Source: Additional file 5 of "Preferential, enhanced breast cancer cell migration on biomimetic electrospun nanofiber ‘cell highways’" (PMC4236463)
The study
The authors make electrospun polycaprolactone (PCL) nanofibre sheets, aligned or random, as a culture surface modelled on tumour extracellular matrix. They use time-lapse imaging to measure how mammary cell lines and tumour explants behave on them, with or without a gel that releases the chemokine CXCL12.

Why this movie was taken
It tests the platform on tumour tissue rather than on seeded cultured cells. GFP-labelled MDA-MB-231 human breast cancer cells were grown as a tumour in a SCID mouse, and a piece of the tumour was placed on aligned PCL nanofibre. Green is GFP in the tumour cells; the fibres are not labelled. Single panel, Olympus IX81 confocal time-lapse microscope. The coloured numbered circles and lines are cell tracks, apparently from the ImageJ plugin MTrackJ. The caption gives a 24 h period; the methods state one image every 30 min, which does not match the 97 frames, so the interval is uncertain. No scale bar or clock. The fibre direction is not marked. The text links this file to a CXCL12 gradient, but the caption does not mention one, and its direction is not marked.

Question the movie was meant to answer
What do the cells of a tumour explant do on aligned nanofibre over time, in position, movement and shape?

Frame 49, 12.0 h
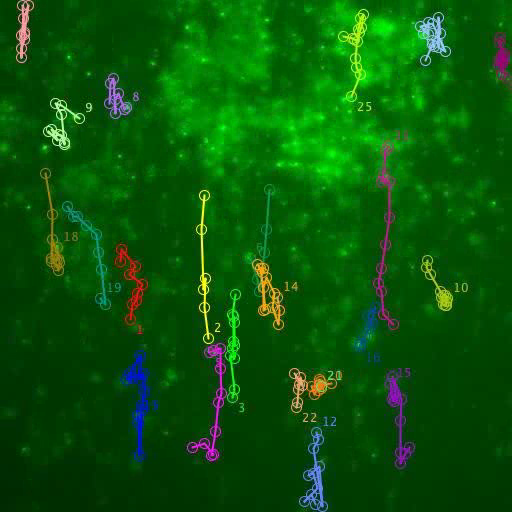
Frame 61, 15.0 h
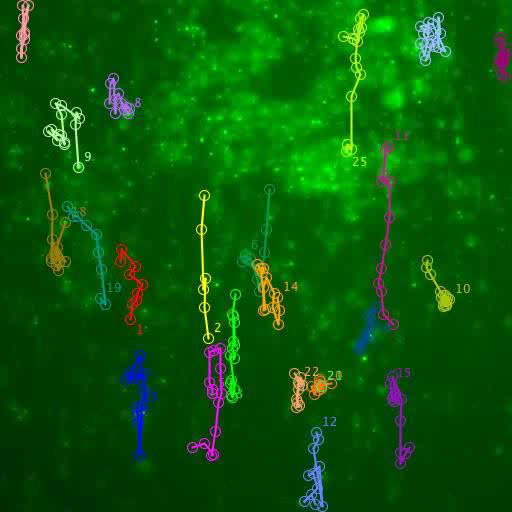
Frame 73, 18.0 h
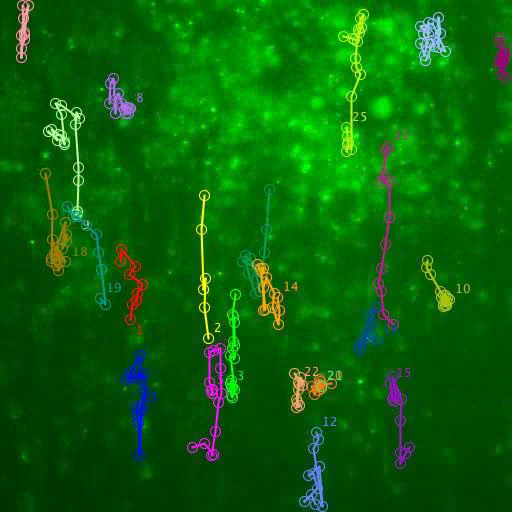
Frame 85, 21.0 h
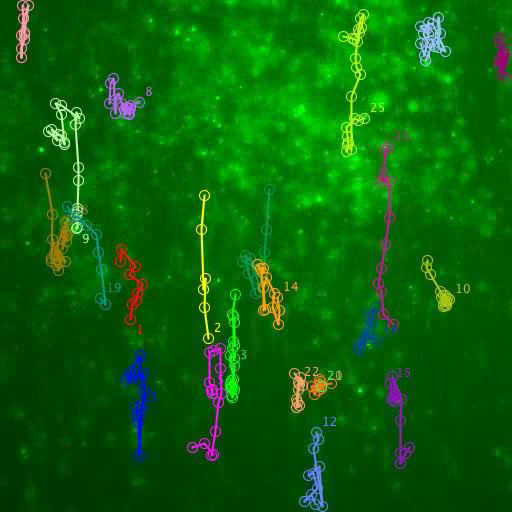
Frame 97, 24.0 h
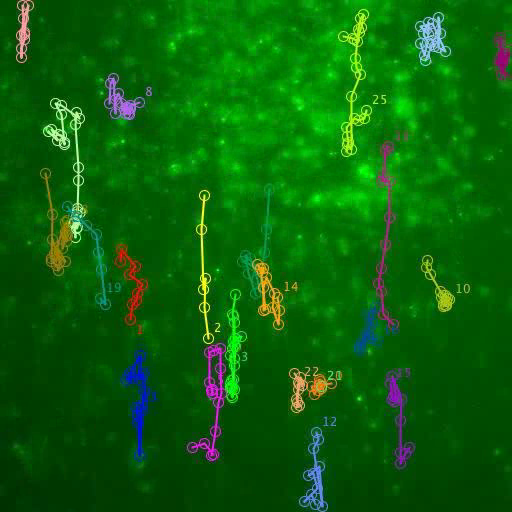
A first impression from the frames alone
A large, smooth, round GFP-positive body appears mid-movie and persists about 10 h among much smaller cells. Seen: from about 13.5-15 h a smooth round body, roughly twice as wide as its neighbours, becomes distinct. It stays recognisable to the end, stays nearly in place for hours, and shifts by about its own width between 21.2 and 21.8 h. The notes do not mention it. Known: MDA-MB-231 populations contain giant polyploid cells, and rounded cells can be entotic hosts or swollen dying cells. A normal mitotic rounding would not usually last this long. Inference: it could be a giant or polyploid cell, a cell arrested in mitosis, a cell-in-cell structure, a small spheroid, or an ordinary cell far out of focus. Its stability while smaller bodies change around it makes it a distinct object.

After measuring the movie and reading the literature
One unusually large round body in tumour explant
In one piece of breast tumour on nanofibres, one smooth, round, GFP-bright body about twice as wide as its neighbours stays round for 38 frames while moving back and forth; it is probably a rounded, oversized tumour cell, but no nuclear label exists to prove it, and the authors' Figure 7b shows it without comment.

The body is real; what it is cannot be decided from this file. There is no nuclear, membrane or viability label and no z-stack, and the count is one body in one explant.

From frame 60 to 97 a smooth round GFP-positive object is fitted in 38 of 38 frames: width 18.4 ± 1.1 px, aspect 1.09, steady brightness. Typical detected bodies are 9-11 px. A disc test accepts it in 13 of 13 sampled frames; four other discs passed in those frames, none twice. It is therefore distinct, but not the only bright or large object: in 9 of 12 frames some blob has at least its flux, partly track overlay.

Simple defocus is unlikely. Its light is 9-12.6 times that of typical small bodies, whereas blurring adds none and should cut the peak threefold. Its edges are softer than a neighbour's in the movie, but the less compressed Figure 7b shows a crisp disc.

The first reader's wording needs narrowing. The body covers about 184 px and ends 5 px from its start, with steps of 16 and 18 px while surrounding tissue moved about 2 px; smaller movements are partly shared with the tissue. Secure tracking starts at frame 60, and an earlier origin inside the tissue is possible but ambiguous.

The likeliest explanation, about 55%, is one rounded, oversized tumour cell. In one of three culture movies, Additional file 3, a persistent giant cell of the same line rounds for about four frames, looks two-lobed, then is single again, which may be failed division or overlap. Published work reports a small giant-cell subpopulation in untreated MDA-MB-231 (PMC6085392). Against it: on the figure's scale the body is only about 18-19 µm, in a model whose circulating cells have nuclei of 13-15 µm, so the neighbours may be the abnormal ones. A tight cluster, cell-in-cell or loaded phagocyte would look alike.

The passages read do not mention it, but Figure 7b displays it. By eye that panel, labelled 24 h, fits frame 85 rather than the last frame, so hours are uncertain and frame counts safer. Figure 7a shows only smaller round bodies.

Overall: a confirmed but modest observation, one live example of a probably known kind of cell.

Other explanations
Normal-size rounded tumour cell among small, shrunken or fragmented ones: about 18%. For: absolute size about 18-19 µm. Against: most segmented cells in the culture movies are about 10-16 px wide, though their scale is not given.
Compact cluster, small spheroid, cell-in-cell or host phagocyte filled with GFP: about 14%. For: would give the same size and flux; no membrane or nuclear label. Against: no lobe, dark ring or crescent in Figure 7b, but that disc is near saturation, so the test is weak.
Swollen or dying cell: about 6%. For: never spreads. Against: brightness and width steady over 38 frames, no bursting seen; no viability dye.
Ordinary cell out of focus: about 4%. For: edges softer than the neighbour's in the movie. Against: blurring 10 px to 18.4 px should cut the peak 3.4-fold without adding flux, yet the peak equals or exceeds the maximum of small bodies in most of 12 frames and flux is 9-12.6 times the median; Figure 7b disc is crisp.
Mitotic arrest: about 2%. 38 round frames exceed the about 4 seen in Additional file 3, n = 1 division-like event at a different frame interval; no nuclear label.
Bubble or autofluorescent particle: about 1%. Only one channel exists, so autofluorescence is not tested directly.

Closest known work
Nearest opened: PMC6085392 (passages read): a small polyploid giant cell subpopulation exists in untreated MDA-MB-231 and rises with paclitaxel; 24 h time-lapse shows it surviving drug. Same: cell line, oversized cells, live imaging. Differs: 2D culture, ploidy and nuclear size measured. Left as new: one probable oversized cell filmed leaving or lying in a drug-free xenograft explant on fibres, identity unproven.
PMC10739852 (passages read): breast PGCCs counted by nuclear area; 2 against about 5,100-5,700 in untreated SUM159, commoner in Vari068. Differs: culture, no explant.
PMC4690326 (passages read): PGCCs in fixed breast tumour sections and CoCl2-treated MDA-MB-231; nucleus at least 3 times normal. Differs: no live explant.
PMC6679018 (passages read): MDA-MB-231 xenograft blood with 'atypical giant cells' of 20-300 µm, suspected host origin. Differs: fixed, circulating.
PMC10338627, PMC9957731 (not opened; abstracts): time-lapse of enlarged polyaneuploid cells with increased motility, and of PGCC formation in organoids.

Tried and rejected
Defocus of an ordinary cell: disfavoured on flux, peak and Figure 7b, though movie edges are softer than the neighbour's. Pure stage or tissue drift: does not account for the two largest steps, but shares part of the motion (r 0.41, 0.45), which weakens the single-neighbour test. The fixed-spot drift test was unusable because the spots moved or were overlay. Swelling or growth: none measured from frame 60. All-blob Gaussian fit returned nothing, replaced by aperture photometry. Backward linking before frame 60 stayed ambiguous. Area of the culture giant cell is unreliable in many frames because it merges with a neighbour.

